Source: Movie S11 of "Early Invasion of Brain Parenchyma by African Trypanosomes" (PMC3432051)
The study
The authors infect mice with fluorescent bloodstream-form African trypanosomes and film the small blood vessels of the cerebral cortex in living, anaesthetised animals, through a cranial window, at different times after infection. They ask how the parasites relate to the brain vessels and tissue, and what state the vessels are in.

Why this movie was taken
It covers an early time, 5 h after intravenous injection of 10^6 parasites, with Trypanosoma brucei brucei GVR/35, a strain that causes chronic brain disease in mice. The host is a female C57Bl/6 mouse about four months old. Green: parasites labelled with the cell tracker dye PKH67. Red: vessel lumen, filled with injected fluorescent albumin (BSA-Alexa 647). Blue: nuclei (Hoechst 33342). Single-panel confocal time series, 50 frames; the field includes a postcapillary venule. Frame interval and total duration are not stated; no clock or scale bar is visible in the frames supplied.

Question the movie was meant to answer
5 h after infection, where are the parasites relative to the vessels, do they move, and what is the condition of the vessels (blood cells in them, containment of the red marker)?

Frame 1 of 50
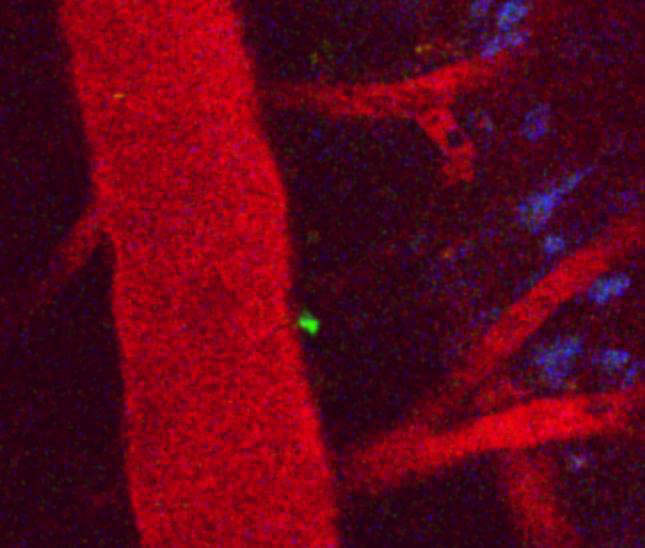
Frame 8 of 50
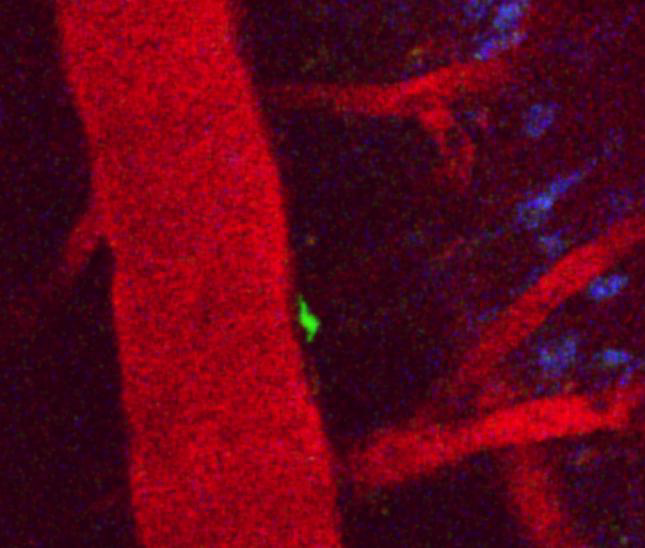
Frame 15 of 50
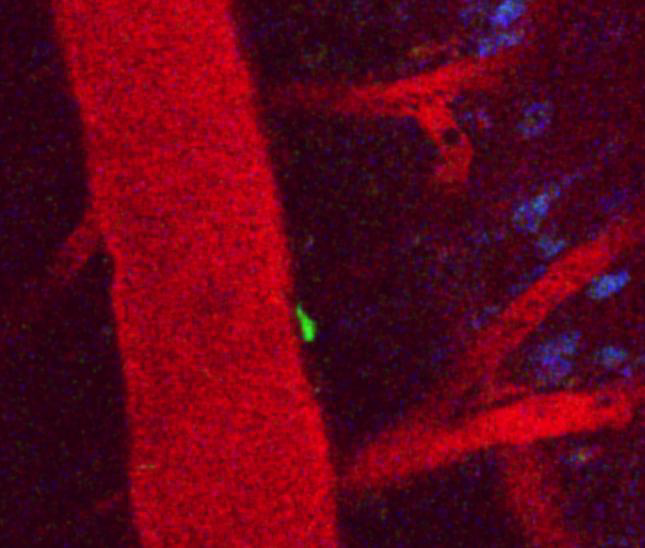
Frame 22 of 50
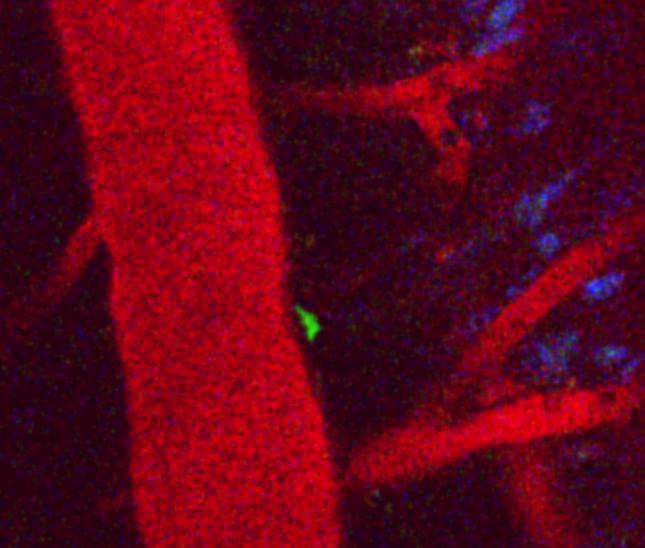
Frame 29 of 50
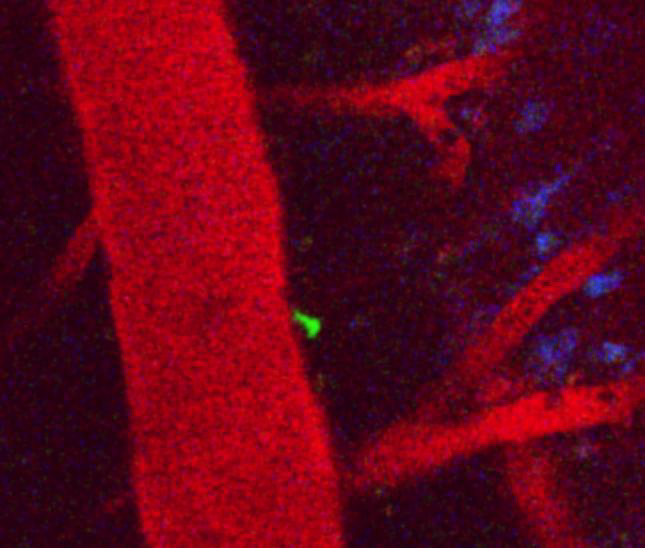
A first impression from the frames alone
One PKH67-labelled parasite sits outside the tracer at 5 h, with no leak or leukocyte cuff beside it. Frames show: the body lies beyond the lumen edge in every frame, carries only tissue-level tracer, and the albumin edge beside it stays sharp; no row of Hoechst nuclei lines the venule. Established: perivascular entry is usually studied later in infection, with inflammation. Inference: a trypanosome may reach the wall or perivascular space within hours without gross barrier opening. One plane cannot exclude a small tracer-poor vessel, or a position above or below the lumen edge.

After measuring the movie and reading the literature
Parasite beside a non-leaking brain vein at 5 hours
Five hours after injection, one live trypanosome in one movie wriggles within about 6 micrometres of a brain venule's blood column with no gross leakage, as the source paper already reports, but the movie cannot say whether it is in the vessel wall, the surrounding space, the membranes over the brain or the brain tissue.

What cannot be tested comes first. There is no z-stack, no label for wall or glial boundary, and no film of a crossing, so how the parasite arrived, and in which compartment it sits, stay open.

What is seen is one parasite beside one venule about 42 µm wide. In 50 of 50 frames most of its body lies outside the albumin column, and never more than 6 µm away. In 9 of 50 it comes so near that the blurred edge could not by itself place it outside. Its red signal is slightly above tissue, by about 3% of the step between tissue and blood, for reasons unknown; 21 parasites inside the lumen carry full blood-level red.

The vessel shows no gross leak. Albumin falls off beside the parasite as elsewhere and does not rise during filming. In Movie S5, where the authors describe leakage, perivascular tracer is about as bright as the lumen. Small leaks were not calibrated, and leakage before the tracer was given is invisible.

The leukocyte claim needs narrowing. No nuclei line this venule, but nothing blue is visible in that part of the field, not even endothelium, so the blue channel says nothing about a cuff. Cells arrested inside the lumen would cast shadows: inserted 8 µm discs dent the edge by 22-35 px in 6 of 6 positions, and the real walls dent by at most 4 px. That excludes arrested cells in this plane only.

The parasite bends and makes one trip of about 10 µm along the wall and back, while vessels and nuclei move at most about 2 px. A perivascular position suits this better than free parenchyma, but a pial position or an unseen channel remains possible.

Movie S10, the other 5 h movie, shows the same: one parasite outside the lumen in 33 of 33 detected frames. That makes two parasites in two movies. The later movies show contrasting states, as do Figures 5 and 7.

This is not new. Figure 8 prints this very movie and asks readers to note the absence of arrested leukocytes and leakage. The Discussion proposes rapid perivascular entry and admits that the route is unknown. Later work disputes such timing: a rat study notes the lack of histological proof, and thinned-skull imaging finds extravascular parasites in the meninges from day 5 or later. The residue is small: "parenchyma" in the movie title goes beyond what this movie shows, and its blue channel cannot support a no-cuff claim.

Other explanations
(1) Parenchyma, as the S11 caption says: about 15%. For: paper's label. Against: stays within 6 µm and follows the wall, unlike S10's parasite, whose position I put at about 3-19 µm from its vessel (a check pixel distances, rescaled by eye to a 67 px bar from a check, because the script's 97 px bar count was wrong).
(2) Subarachnoid/pial space beside a surface vein: about 15%. For: large vessel, no nuclei seen around it; Coles 2015 places extravascular parasites essentially in dura. Against: authors say pial vessels near the coverslip were excluded; no z-stack shown.
(3) Unperfused side vessel, or luminal above/below the plane: about 10%. For: the small red excess. Against: luminal parasites read full lumen red and streak past.
(4) PKH67 debris or a dye-laden host cell: under 5%. Against: fast bending and reversal. Not confirmed by kinetoplast.
(5) Separate from location, surgery admitted it: not excluded. For: open craniotomy; thinned-skull imaging saw virtually none outside vessels at day 3 in another strain. Against: no gross leak; damaged animals excluded; 66% of 44 parasites at PCVs.

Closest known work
Nearest: PMC3432051 (source, opened): same cell, same hour, same claim. Nothing substantive is left as new; only a distance measurement and a caution about the blue channel.
PMC5217973 (opened): rat study; parasites do not invade neuropil immediately; says its findings are at variance with the source's exit within hours, not verified histologically.
PMC3749981 (opened): thinned skull; virtually none extravascular at day 3 (strain 427), meninges from day 5, parenchyma by day 21.
PMC4400075 (opened): GVR35 extravascular usually from about day 11, essentially confined to dura.
PMC3950183 (opened): favours choroid plexus/CSF entry; parasites in pia mater including Virchow-Robin space.
PMC2707606 (abstract only): in vitro traversal of human brain endothelium.
The four later papers differ in time, window or location from this 5 h movie.

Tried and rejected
Hoechst as evidence against a cuff: rejected, endothelial nuclei are invisible too. My earlier wording that the left wall was untested: now tested, no inward dent over 4 px. "Tissue-level tracer only": narrowed, there is a small positive excess. Green bleed-through by pixel brightness: not supported (r = -0.02). Drift or focus as cause of the wall trip: static structures moved at most about 2 px. Slow leak during the recording: none. S10 scale from the automatic bar count (97 px): rejected as a miscount. Two literature searches gave nothing closer.

